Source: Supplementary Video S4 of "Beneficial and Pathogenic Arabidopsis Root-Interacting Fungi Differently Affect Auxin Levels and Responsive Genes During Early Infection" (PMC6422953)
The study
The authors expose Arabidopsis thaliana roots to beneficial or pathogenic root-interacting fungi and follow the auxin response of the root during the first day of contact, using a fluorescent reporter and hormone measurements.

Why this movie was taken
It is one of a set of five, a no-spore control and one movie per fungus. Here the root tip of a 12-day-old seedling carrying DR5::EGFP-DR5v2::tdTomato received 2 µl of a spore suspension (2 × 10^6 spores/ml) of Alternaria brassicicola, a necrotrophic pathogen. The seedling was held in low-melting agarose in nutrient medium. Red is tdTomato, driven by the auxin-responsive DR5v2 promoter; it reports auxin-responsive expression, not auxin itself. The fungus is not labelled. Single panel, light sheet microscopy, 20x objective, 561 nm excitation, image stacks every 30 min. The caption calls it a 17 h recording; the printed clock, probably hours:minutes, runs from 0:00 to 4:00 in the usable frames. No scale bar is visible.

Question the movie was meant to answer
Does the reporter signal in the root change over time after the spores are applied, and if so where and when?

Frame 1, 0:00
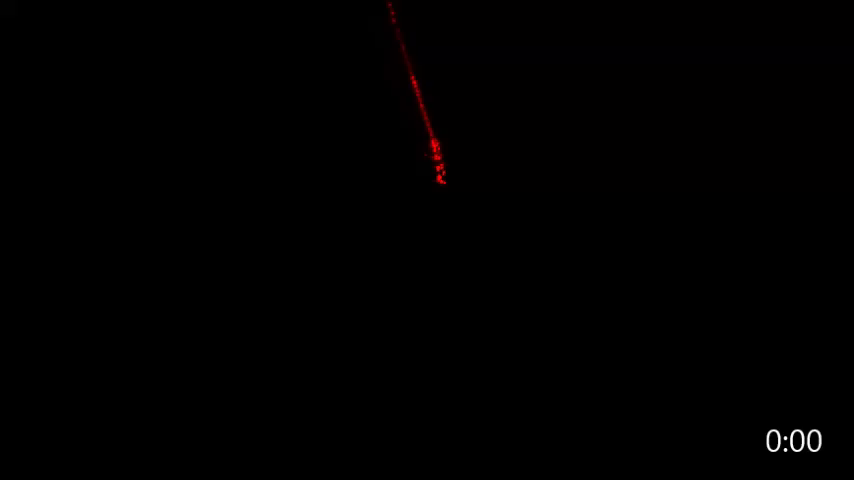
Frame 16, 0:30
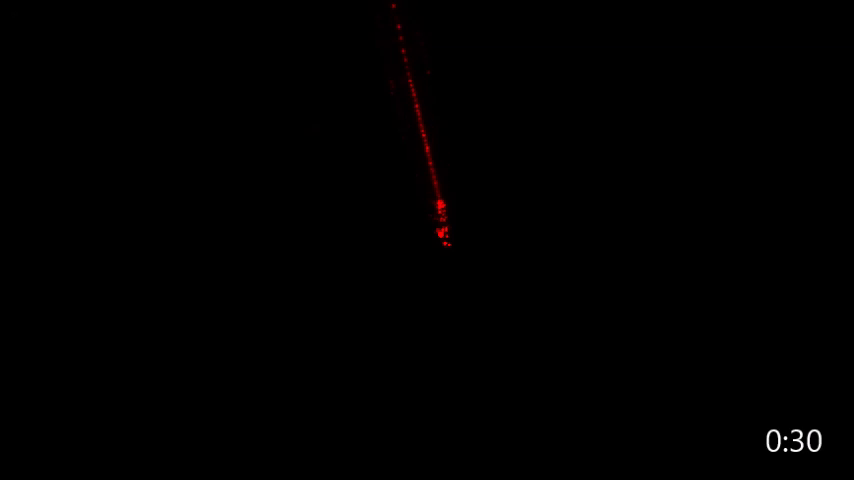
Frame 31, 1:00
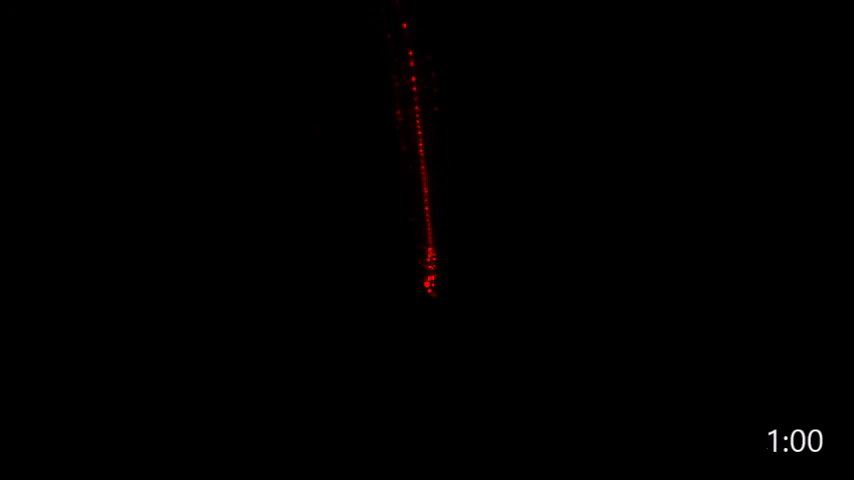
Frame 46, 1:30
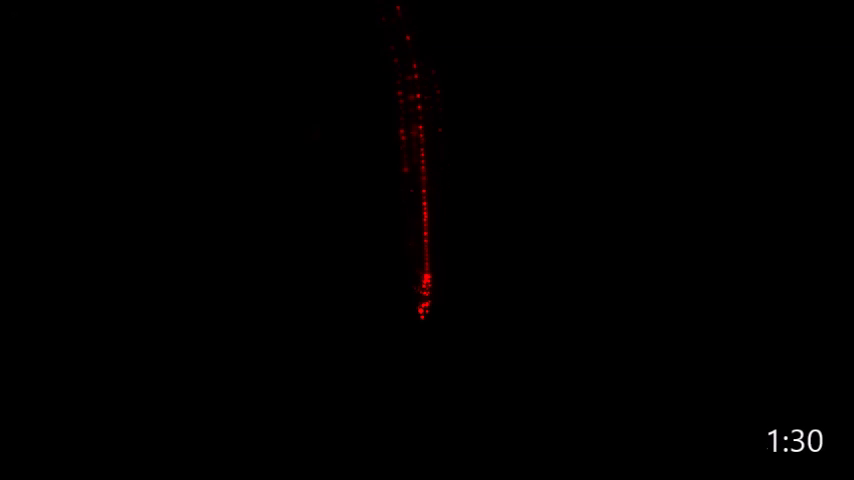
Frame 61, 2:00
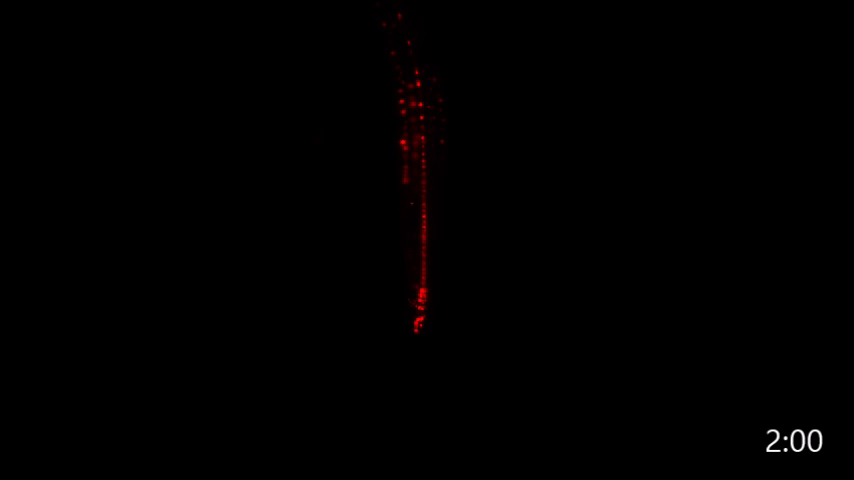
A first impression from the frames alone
Auxin-responsive expression rises in outer tissues shortly before the collapse. Seen: outer nuclei are almost absent at 0:00, faint at 0:30, clear at 1:00, and numerous and brighter by 2:00, mostly on the inner flank, while apex and strand show no matching rise. According to the notes the no-spore root lacks this early rise. Inference: living cells mounted an auxin-responsive programme before losing compartmentation, perhaps from wounding, altered transport, auxin carried with the spores, or a toxin effect. A transcriptional rise just before organ failure could be an early warning of damage.

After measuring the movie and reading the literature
Outer root cells light up before root collapses
In one root exposed to a leaf-spot fungus, an auxin-responsive reporter rose for two hours in outer cells, mostly on the inside of a bend, before the root's signal collapsed; whether the fungus or the bending caused it cannot be told from this one recording.

Untested first: there is one root per condition, no raw stacks, and no mock-treated root with a matching bend. The cause cannot be settled here.

What is seen. Between 0:00 and 2:00 the Alternaria-treated root gains reporter signal in outer cells well behind the tip. Bright outer nuclei go from 0 to 20 on the left and 0 to 9 on the right. All three matched left nuclei brighten, about ninefold on average; both right ones about 2.3-fold; strand nuclei about 1.6-fold. Tip and lower strand do not rise. So the observation holds, but "both flanks" is generous: after allowing for the strand, the right-hand change is small, and its in-frame window shows no sustained rise.

Artefacts. New root enters the frame, but a left window visible throughout rises from about 5 to 90. Sharpness is steady to 2:00 and halves at 2:30. Axial rolling cannot be excluded.

What it may mean. The bright flank is the inner side of a root that bends 15-19 degrees while slowing fourfold. The holder hangs vertically, tip down, so this is probably the lower side, where gravitropism raises auxin response. Against this, the root overshoots vertical, the control bends as far with no outer nuclei through 2 h, and P. indica gains on both flanks. A fungal contribution is equally open: the early rise appears in P. indica (14 to 44 nuclei) and Alternaria, the readable roots whose fungi raise root IAA, and not in control or V. dahliae. That is two against two, with hormones measured at 24 h.

It is not a general prelude to collapse: 1 of 2 collapsing roots shows it, and the surviving P. indica root has it too. The no-spore root develops 50 outer nuclei by 16.5 h, so spores are not required for such a response, only perhaps for its speed.

The paper. Figure 3B plots a whole-root rise to 100% at 2 h; my total for this single movie matches it closely, so the curve is probably one recording, not an average of three. The text says the pathogen did not induce the reporter. It does not localise the rise or mention the bend. Limited searches found no report of it for Alternaria.

Verdict. A real, partly published rise whose cause is unresolved. The firm residue is that in this root the reporter was rising before the signal collapsed, so the later loss is poor evidence of early repression; the paper itself suspects toxicity.

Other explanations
Tissue growing into view: explains most of the strand gain and some of the right flank; not the 3 of 3 left nuclei followed in frame. Sole cause <0.05.

Depth, focus or rolling about the axis: strand nuclei brighten 1.6x by 1:00, so some optical gain is real, and rolling could favour one flank. Against: strand and sharpness are flat from 1:00 to 2:00 while left nuclei triple. No raw stack to exclude it. Main cause 0.08.

Normal differentiation or tdTomato maturation: fits the position; the control and V. dahliae lack it over the same 2 h, and brightening continues at near-fixed distance from the tip. Main cause 0.1.

Early warning of collapse: 1 of 2 collapsing roots shows it, and the larger count is in P. indica, which does not collapse. 0.15.

Mounting, wounding or contact stress: the control was mounted too and shows 0 outer nuclei to 2 h, but its later rise (50 by 16.5 h) shows spores are not required. Main cause 0.15.

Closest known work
Nearest: PMC6422953 (source, opened). Same movie; whole-root rise plotted as a total. Left as new: that 63% of it comes from outer cells of one flank, that it coincides with bending and slowing, and that it contradicts the text's 'did not induce'.

PMC5049384 (opened, passages): gravistimulated roots, DII-VENUS asymmetry by 30 min, stronger DR5::GFP on the lower side at 4 h. Same: one-sided auxin response. Differs: signal described in tip/root cap, 90-degree turn, no fungus.

PMC7997360 (opened, passages): salt raises active auxin (R2D2) in root epidermis of the transition zone. Same: outer-tissue response under stress. Differs: salt, 48 h in the R2D2 passage, no collapse.

Search openings only: PMC10264606 (rapid auxin inhibition of elongation), PMC4639627 (Fusarium volatiles and DR5::GUS).

Searches on Alternaria and DR5, early fungal DR5 induction, and necrotroph-induced auxin response before death gave no closer report; a limited search.

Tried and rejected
Field entry as full explanation: rejected for the left flank, accepted for most of the strand gain. Focus drift before 2:00: not seen. Saturation: at most 15 pixels >=250. Splicing: none; 15 frames per time point plus a small compression refresh. 'Concave flank brightens' as a general rule: not supported, 1 root clear, P. indica gains on both flanks, control shows none. 'Rise precedes collapse' as a general rule: 1 of 2. Not used: P. indica straightening at 4-5 h, which jumped to a bright flank, and tip positions after 2:30 in the main movie, where the tip has faded. Nucleus matching was by eye.

